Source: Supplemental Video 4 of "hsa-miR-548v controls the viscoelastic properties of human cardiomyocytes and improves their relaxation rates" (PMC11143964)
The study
The authors screen human microRNA mimics in cardiomyocytes derived from human induced pluripotent stem cells (iPSCs), then test one microRNA in engineered cardiac tissues, measuring contraction and relaxation from movies of tissue motion.

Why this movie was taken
It is one of several movies (3-6) of engineered tissues, cited as recorded after about 2 weeks of culture, just before microRNA transfection. The ring is a tissue of iPSC-derived cardiomyocytes and human fibroblasts mixed 3:1 and grown in a mold; such tissues are about 400 µm in size. Single-panel bright-field view, no fluorescent marker, 10x objective, high-speed camera. Ring tissues were recorded for 10 s without stated pacing; the frames carry no clock or scale bar. The caption does not say which iPSC line this is (probably one of three healthy control lines), and treatment is not labelled (probably untreated).

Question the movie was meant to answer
Does the ring-shaped tissue move, and if so, how, how often and how fast in each direction?

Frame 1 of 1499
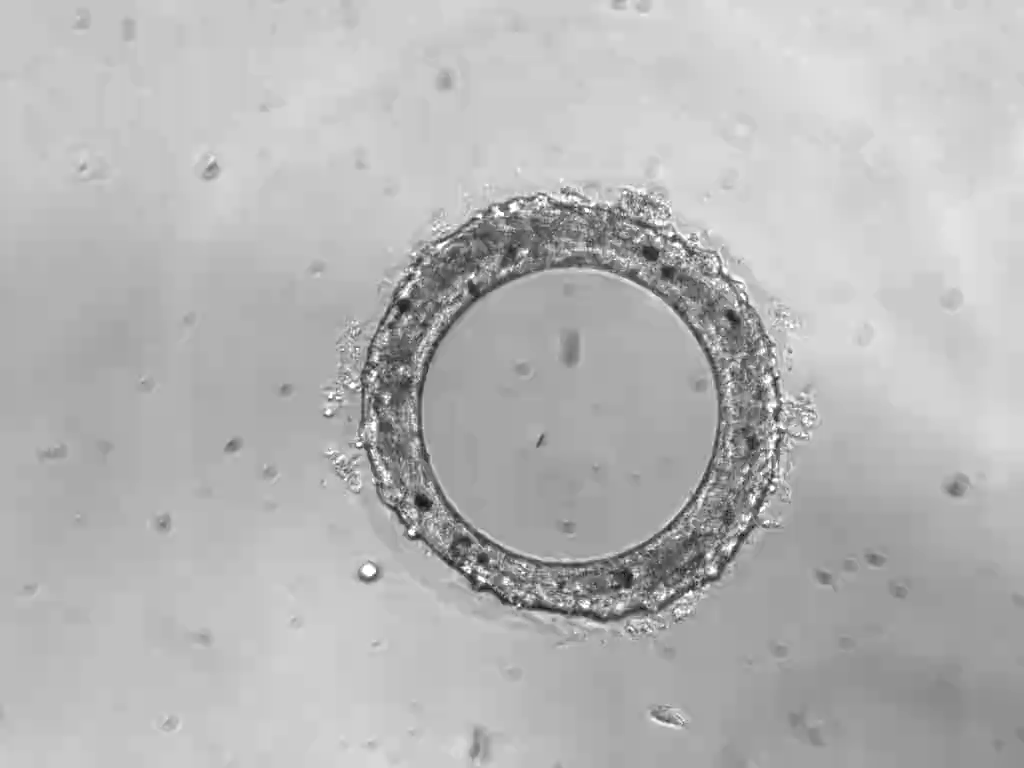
The tissue is a closed band of human iPSC-derived cardiomyocytes and fibroblasts, seeded 3:1 and compacted into a ring after about two weeks. In engineered heart tissues generally, fibroblasts pull cells and matrix together, while cardiomyocytes couple through gap junctions so that an action potential can spread through the band. Each action potential admits calcium, which triggers further release from the sarcoplasmic reticulum and lets myosin pull on actin. Relaxation follows as SERCA and the sodium-calcium exchanger clear calcium, cross-bridges detach and stretched elastic elements recoil. Immature iPSC cardiomyocytes often fire spontaneously, so unpaced beating is plausible here; its rate and the speeds of shortening and return are what the movie can reveal.

In this frame the band is continuous and dense, with no break that would interrupt force or conduction. Its inner margin is smooth and almost perfectly circular, probably because the cells have tightened around a central pillar of the mold. In a closely similar published assay (same 3:1 mix, 400 µm rings) that pillar is a soft, transparent hydrogel that the beating ring squeezes (PMC11001295), so an opening that looks empty may be filled with gel. Loose clusters on the ragged outer margin are probably unincorporated or dying cells, and the dark spots in the wall may be dead cells or dense aggregates. Bright field cannot separate cardiomyocytes from fibroblasts, and one frame cannot show whether the ring is resting or contracting.

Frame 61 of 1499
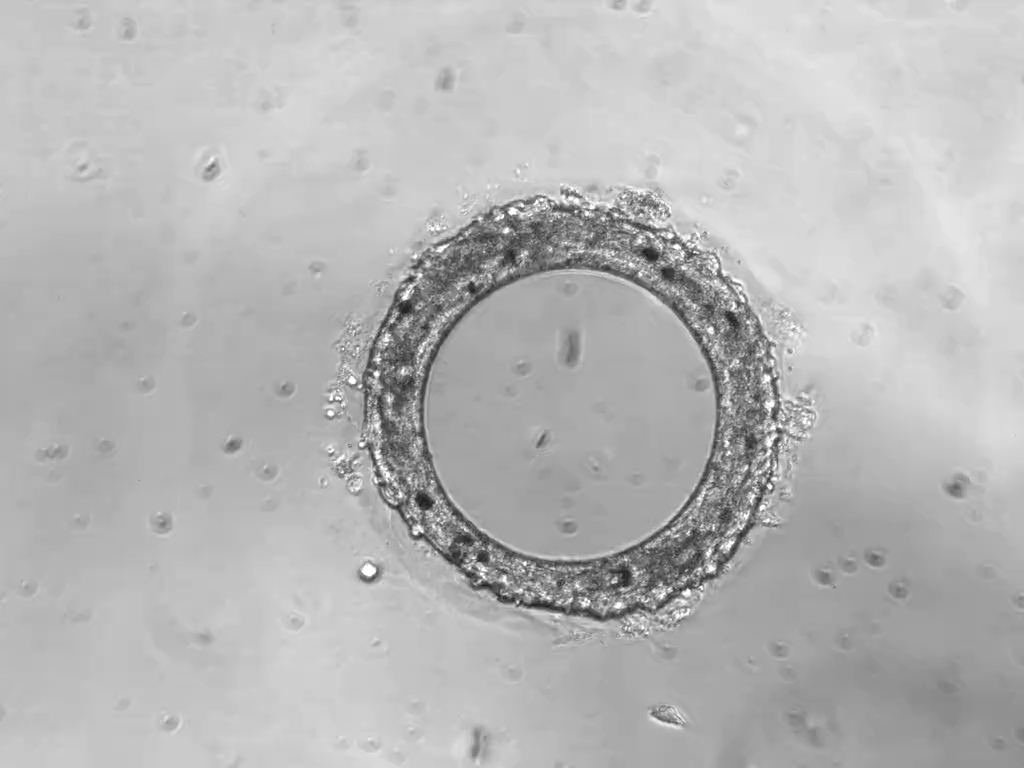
The ring completes most of one spontaneous beat, with its cardiomyocytes shortening together around the whole circumference. It stays at rest length through frame 21. By frame 31 the opening has lost most of its eventual one-sixth of diameter, and it is narrowest near frame 38. The wall thickens as it shortens, as expected for tissue of nearly constant volume. Inward movement on all sides fits an action potential crossing the band quickly through gap junctions, with calcium release then engaging myosin. A bead lying outside the ring stays put, so the movement belongs to the tissue rather than the stage.

Return is slower: the ring is only partly re-expanded at frame 51 and just short of its starting size at frame 61, probably because calcium removal and cross-bridge detachment lag behind activation. If the 10 s recording spans all 1499 frames, shortening takes roughly 0.1 s.

The outer clusters are left behind, so they are not firmly coupled to the wall. Inside the opening, a small dark fleck is carried about a tenth of the way toward the centre and back with the beat. The opening is therefore probably filled by a soft, transparent pillar that the ring squeezes, as in a published ring assay (PMC11001295), which would load the shortening muscle like a spring.

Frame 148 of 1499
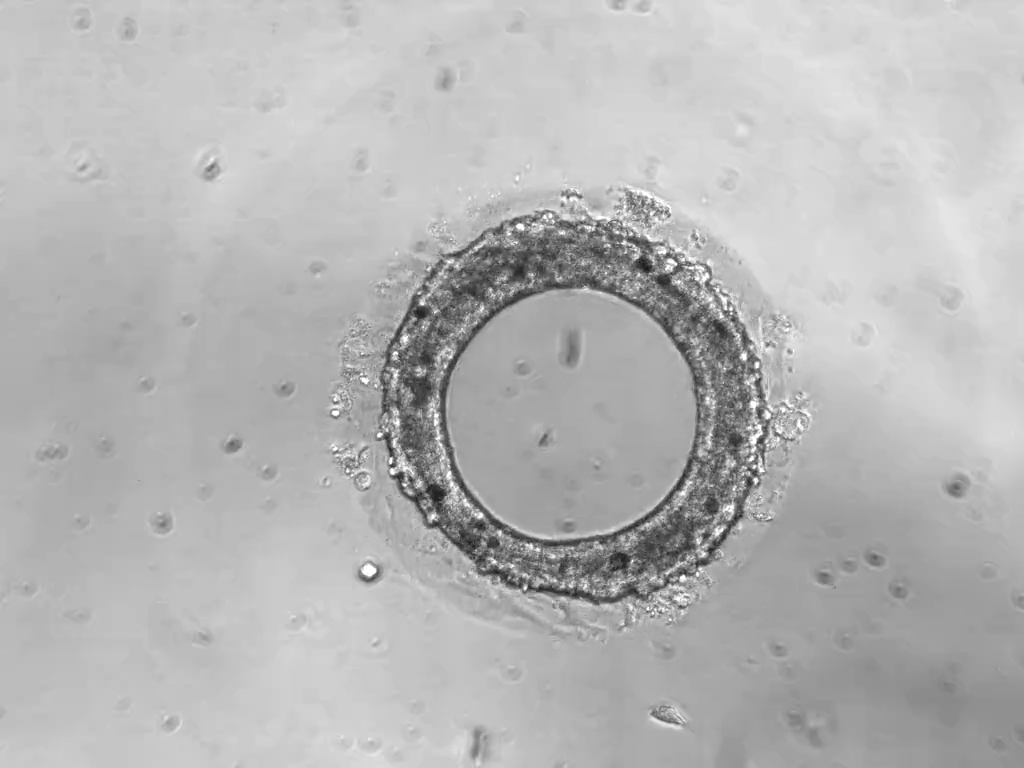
The ring finishes its first relaxation, rests, then fires a second beat. The last small re-expansion is over by about frame 75, a slow tail that probably reflects the final calcium clearance and elastic recoil. The opening then holds its diameter through frame 133, with no extra twitch in the frames sampled. By frame 148 the cardiomyocytes have shortened together again, narrowing the opening by about one-seventh, close to the first beat's peak, so calcium release and force have largely recovered.

The beats start about 100-125 frames apart. If 1499 frames span 10 s, that is about 0.7-0.85 s, or 70-90 beats per minute. During the still interval some cells are probably depolarizing slowly toward threshold; in iPSC-derived cardiomyocytes generally, weak inward-rectifier potassium current and pacemaker current favour this.

The shortening wall again pulls away from the outer clusters, exposing a faint film that hardly follows it. The film may be a flat layer of fibroblasts and matrix stuck to the base, since fibroblasts in similar rings concentrate in a basal layer on the glass (PMC11001295).

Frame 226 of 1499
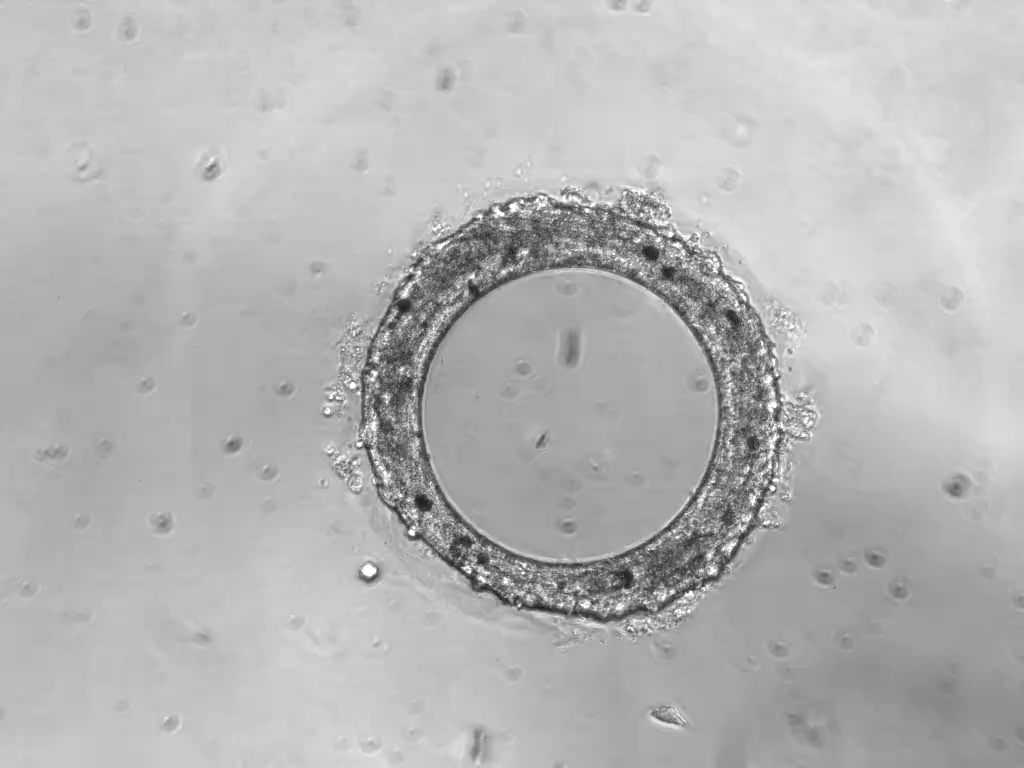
The ring ends its second contraction, relaxes and goes quiet again. The opening is about equally narrow at frames 148 and 161, so the peak falls between them: the narrowing is about 15% at 148, 17% near 154 and 14-15% at 161, with cross-bridges still holding the cardiomyocytes short. By frame 174 the wall has regained about four-fifths of its lost diameter, evenly around the circumference. Such a synchronous release suggests that the coupled cells repolarize and clear calcium nearly together.

Return is clearly the slower phase. The middle four-fifths of the re-expansion take about 17 frames (0.11 s if the recording spans 10 s), against about 8 frames for the same part of shortening, and a slow tail follows. The push outward probably comes from compressed titin, matrix and fibroblasts, and from the squeezed pillar if the opening holds one.

From frame 187 to 226 the ring holds its rest size, and its dark spots stay in place, so no residual shortening is detectable. The third beat has not yet begun, as the earlier interval of 100–125 frames predicts.

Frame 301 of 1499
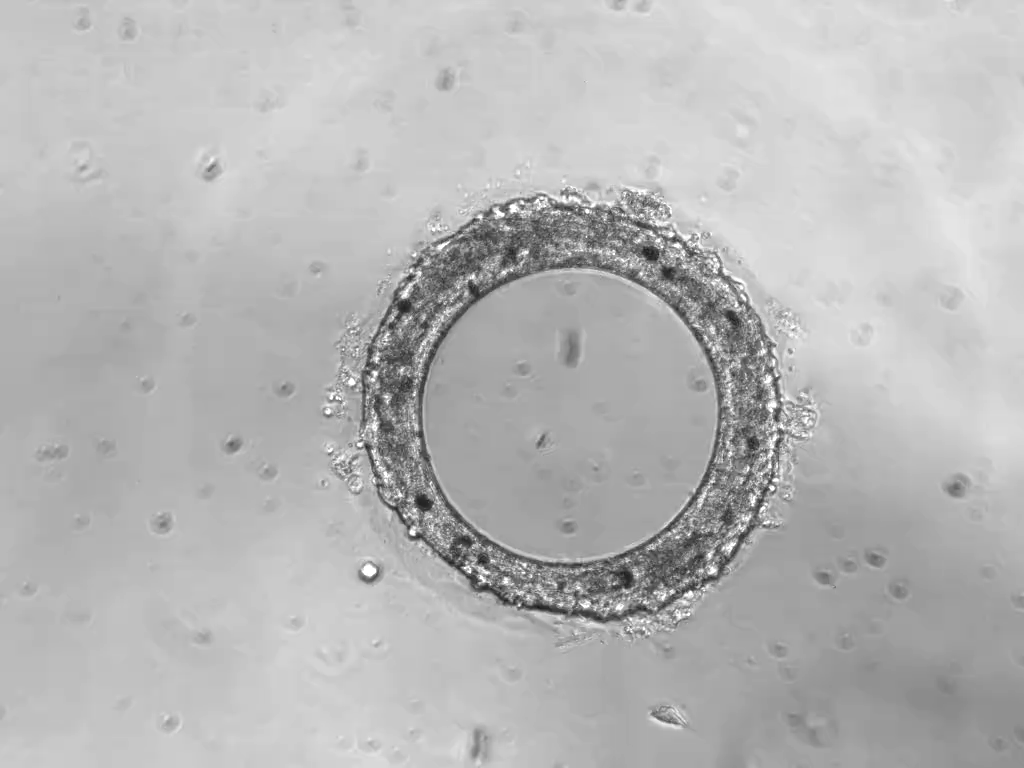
The ring fires its third beat and relaxes fully. It stays at rest size through frame 251; by frame 263 the cardiomyocytes have shortened together, narrowing the opening by about one-seventh, and they go on to a peak of 17% near frame 268, as in the first two beats. Such repeatable shortening suggests that the sarcoplasmic reticulum refills similarly between beats. The outer wall moves in less than the inner wall, so shortening along the middle of the wall is nearer one-tenth.

By frame 276 the opening has already given back nearly a fifth of its narrowing, a slow start that probably reflects calcium still high enough to keep cross-bridges cycling. It regains roughly four-fifths of its lost diameter by frame 289 and the rest by frame 301, when the dark spots are back in place. Shortening takes about 13 frames from onset to peak, but return takes roughly 30, consistent with slower final calcium removal and cross-bridge detachment.

Three onsets now average about 110–121 frames apart, or 74–82 beats per minute if the recording spans 10 s. The similar intervals suggest one steady pacemaking region, though its location is not visible.

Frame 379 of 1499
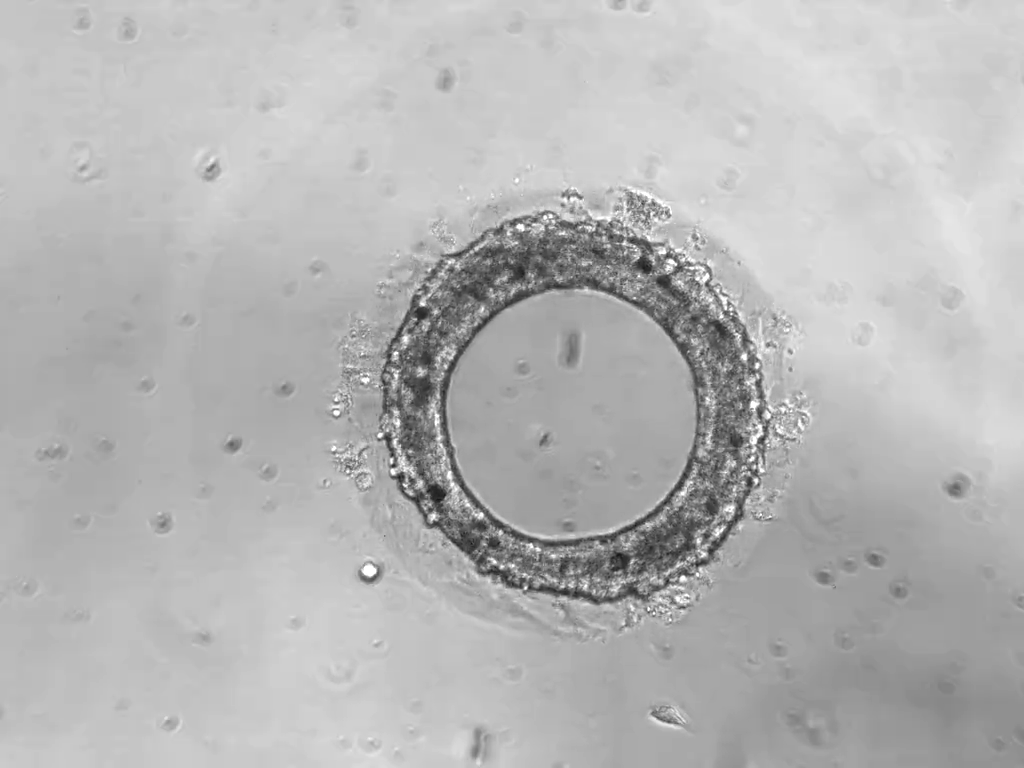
The ring rests for more than half a cycle, then fires its fourth beat. It holds its rest size through frame 366, with no early twitch or slow creep, so any drift of the pacemaking cells toward threshold produces no detectable force. By frame 379 the cardiomyocytes have shortened together and the opening has lost about 15% of its diameter, within the range of the earlier beats; whether this is the peak cannot yet be told.

The dark spots move almost straight inward and keep their angular positions. Each arc therefore shortens by a similar fraction, and none is visibly stretched by stronger neighbours. This supports rapid conduction and evenly distributed contractile cells, although the fibroblasts themselves cannot be picked out.

Across three intervals, onsets average about 112–119 frames apart, narrowing the rate to 75–81 beats per minute if the recording spans 10 s. About nine-tenths of the usual shortening again arrives within 13 frames, under 0.09 s on that assumption.

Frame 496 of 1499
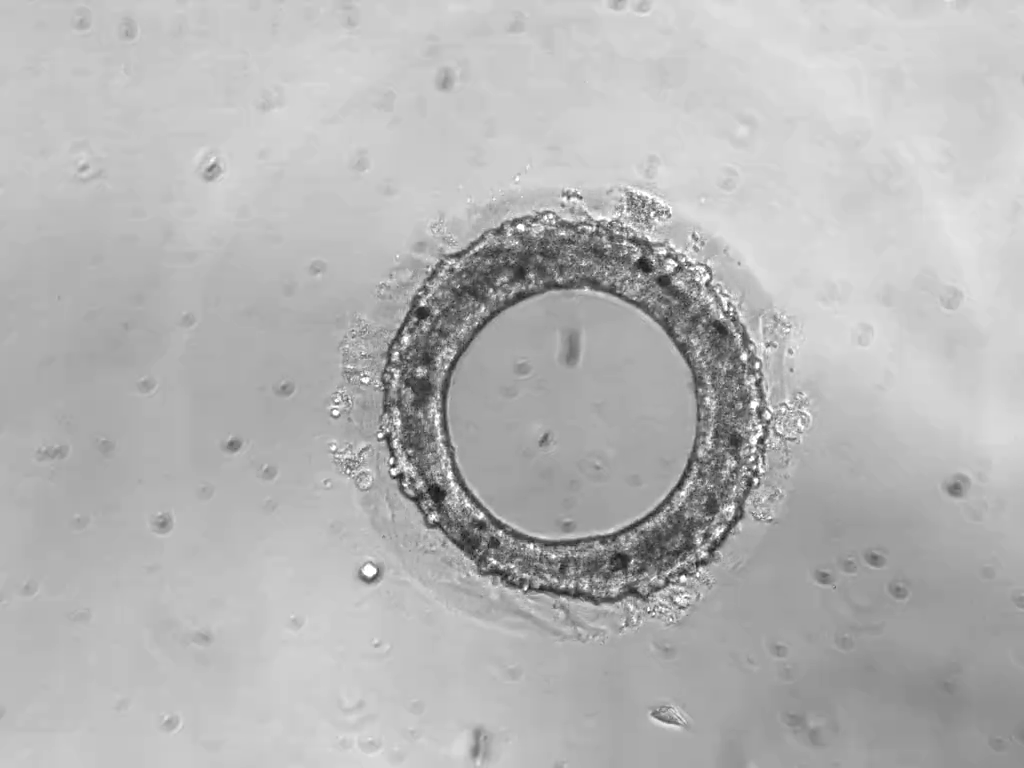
The ring completes its fourth relaxation, rests and fires a fifth beat. At frame 399 it is caught midway through release: the opening has regained a little under half of its lost diameter, and the inner margin is about halfway home on every side. No arc stays clenched or gets ahead of the others, which is stronger evidence that the coupled cells lose calcium and force almost together. By frame 418 the cardiomyocytes are back at rest length, and they hold it through frame 477 with no detectable aftercontraction or early twitch, so any stray calcium release stays too small to move the wall.

By frame 496 the opening is again about 15% narrower, nearly identical to frame 379, and the dark spots occupy almost the same contracted positions. Calcium stores and energy supply therefore probably keep pace with this workload, with no sign of fatigue. Onsets over four intervals still average 112–119 frames apart, so the spontaneous rhythm is steady, although sampling is too sparse to measure small beat-to-beat variation.

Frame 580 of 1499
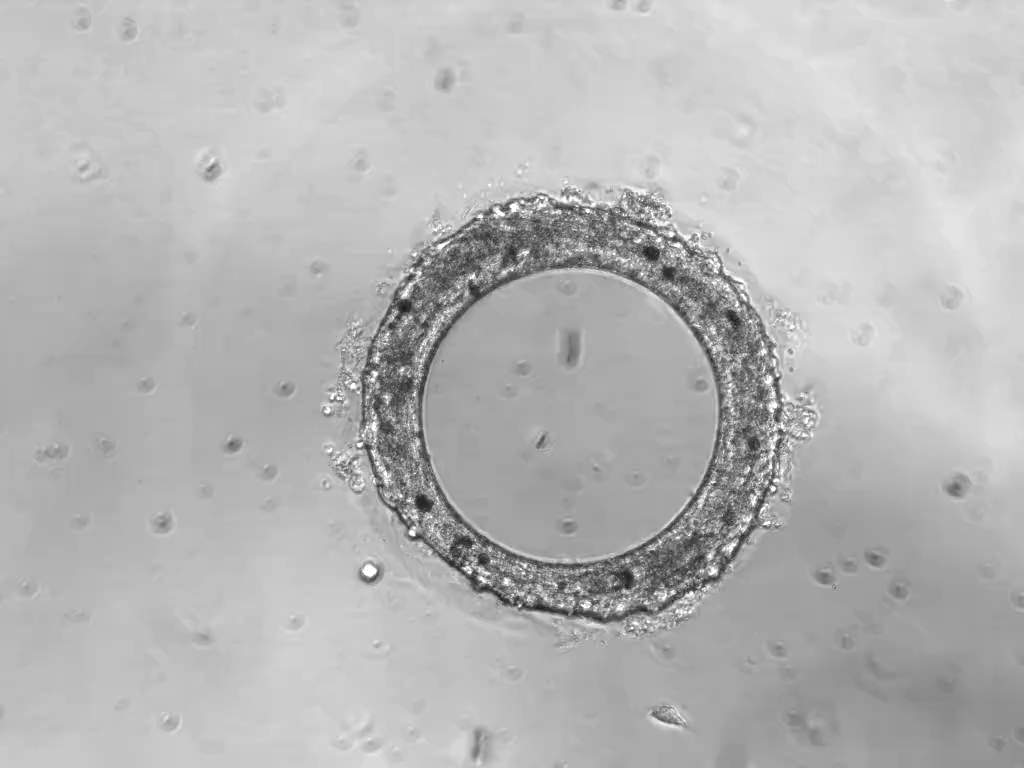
The ring reaches the peak of its fifth beat, relaxes and then rests. From frame 496 the cardiomyocytes keep shortening briefly, taking the opening from 15% to 17% narrower near frame 502; by frame 510 they have given back only about a fifth of this, a slow start during which enough calcium probably remains to keep cross-bridges cycling. By frame 524 the opening has regained nearly nine-tenths of its lost diameter. As calcium falls, thin filaments probably switch off cooperatively while compressed titin and matrix, and probably the soft pillar inside the ring, push outward. The last tenth returns by frame 538, repeating the slow tail of earlier beats.

Comparing frames 496 and 580, the middle of the wall shortens by roughly one-tenth and the wall thickens by a similar fraction. Radial thickening therefore takes up most of the displaced volume, so wall height, which is not visible here, probably changes little.

The ring stays at full size through frame 580 without an aftercontraction. The sixth beat has not begun, as expected: earlier intervals put it near frames 590–615.

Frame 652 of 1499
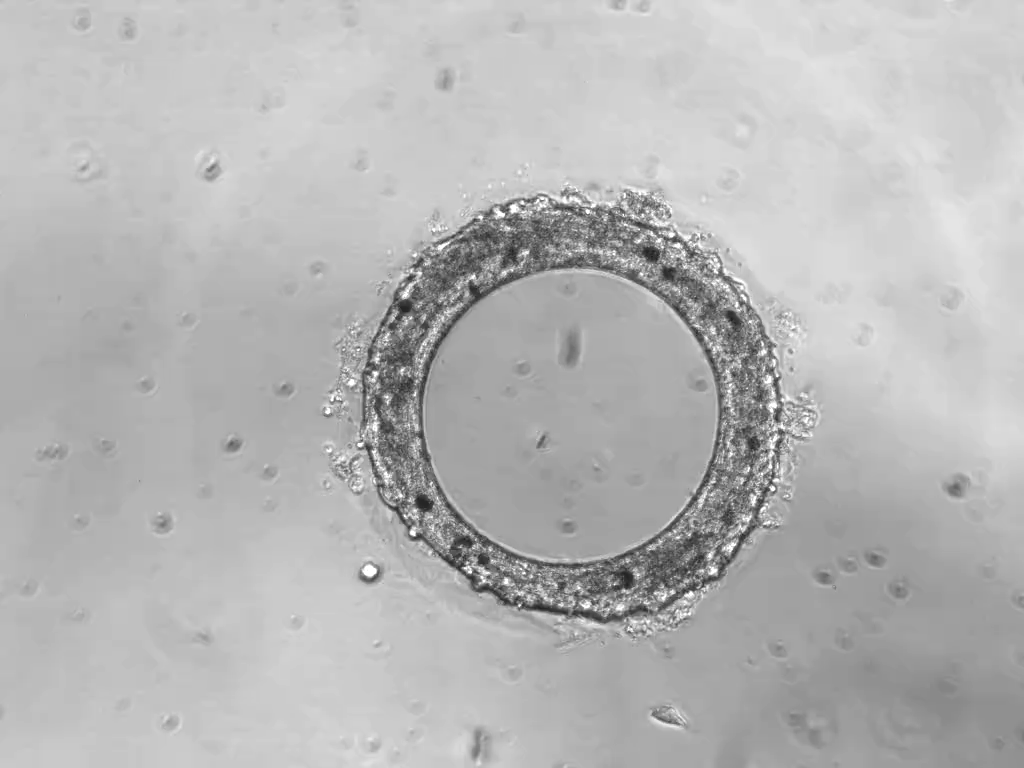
The ring fires its sixth beat and relaxes fully. It is still at rest length at frame 604, but by frame 616 the cardiomyocytes have shortened together and the opening is about 16% narrower, close to the first beat's peak. With no sign of weakening, calcium release and energy supply are probably being sustained. The outer margin looks more scalloped as it shortens, probably because surface cells that contract little are crowded onto a smaller perimeter.

Return again has a shoulder, a fast phase and a tail. The opening regains about a quarter of its lost diameter by frame 628, nine-tenths by 640 and the rest by 652. The whole shortening therefore fits within 12 frames, whereas return needs more than 24, consistent with calcium clearance and cross-bridge detachment lagging behind activation.

The beat arrives when predicted: five intervals average about 115–119 frames, or 76–78 beats per minute if the recording spans 10 s, as expected from stable spontaneous pacemaking.

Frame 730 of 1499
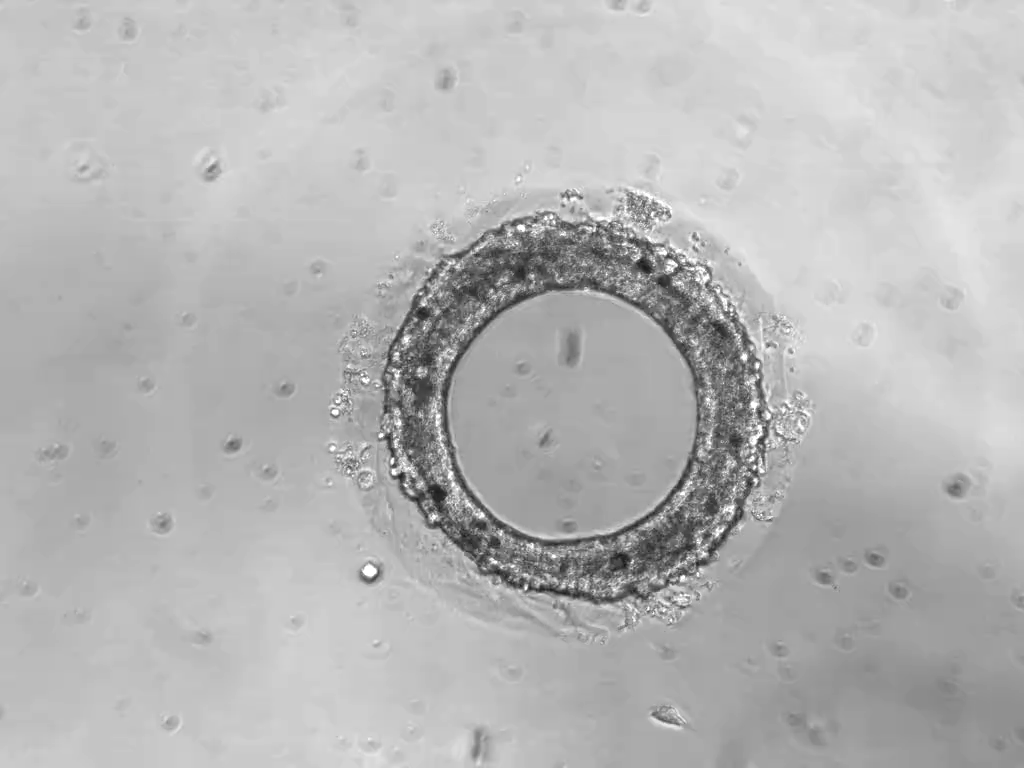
The ring spends most of this interval in diastole, then fires its seventh beat. It holds full rest size through frame 717, about 65 frames with no aftercontraction or creep, so free calcium probably stays below the level that would recruit a visible number of cross-bridges. By frame 730 the cardiomyocytes have shortened together and the opening is about 15% narrower, within the range of earlier beats. The next frames must show whether this is the peak.

The opening narrows equally along both axes, and its centre hardly shifts. Roughly even circumferential tension would do this, whereas a firm attachment on one side would drag the ring toward it. The outer clusters and film, again left behind, therefore probably impose little load. Shortening is probably opposed by the ring's own elasticity and by a soft pillar in the opening, since the dark fleck inside is again pressed inward with the wall; how the load divides between them cannot be seen.

Six intervals now average about 114–118 frames, or 76–79 beats per minute if the recording spans 10 s, so spontaneous pacemaking remains steady.

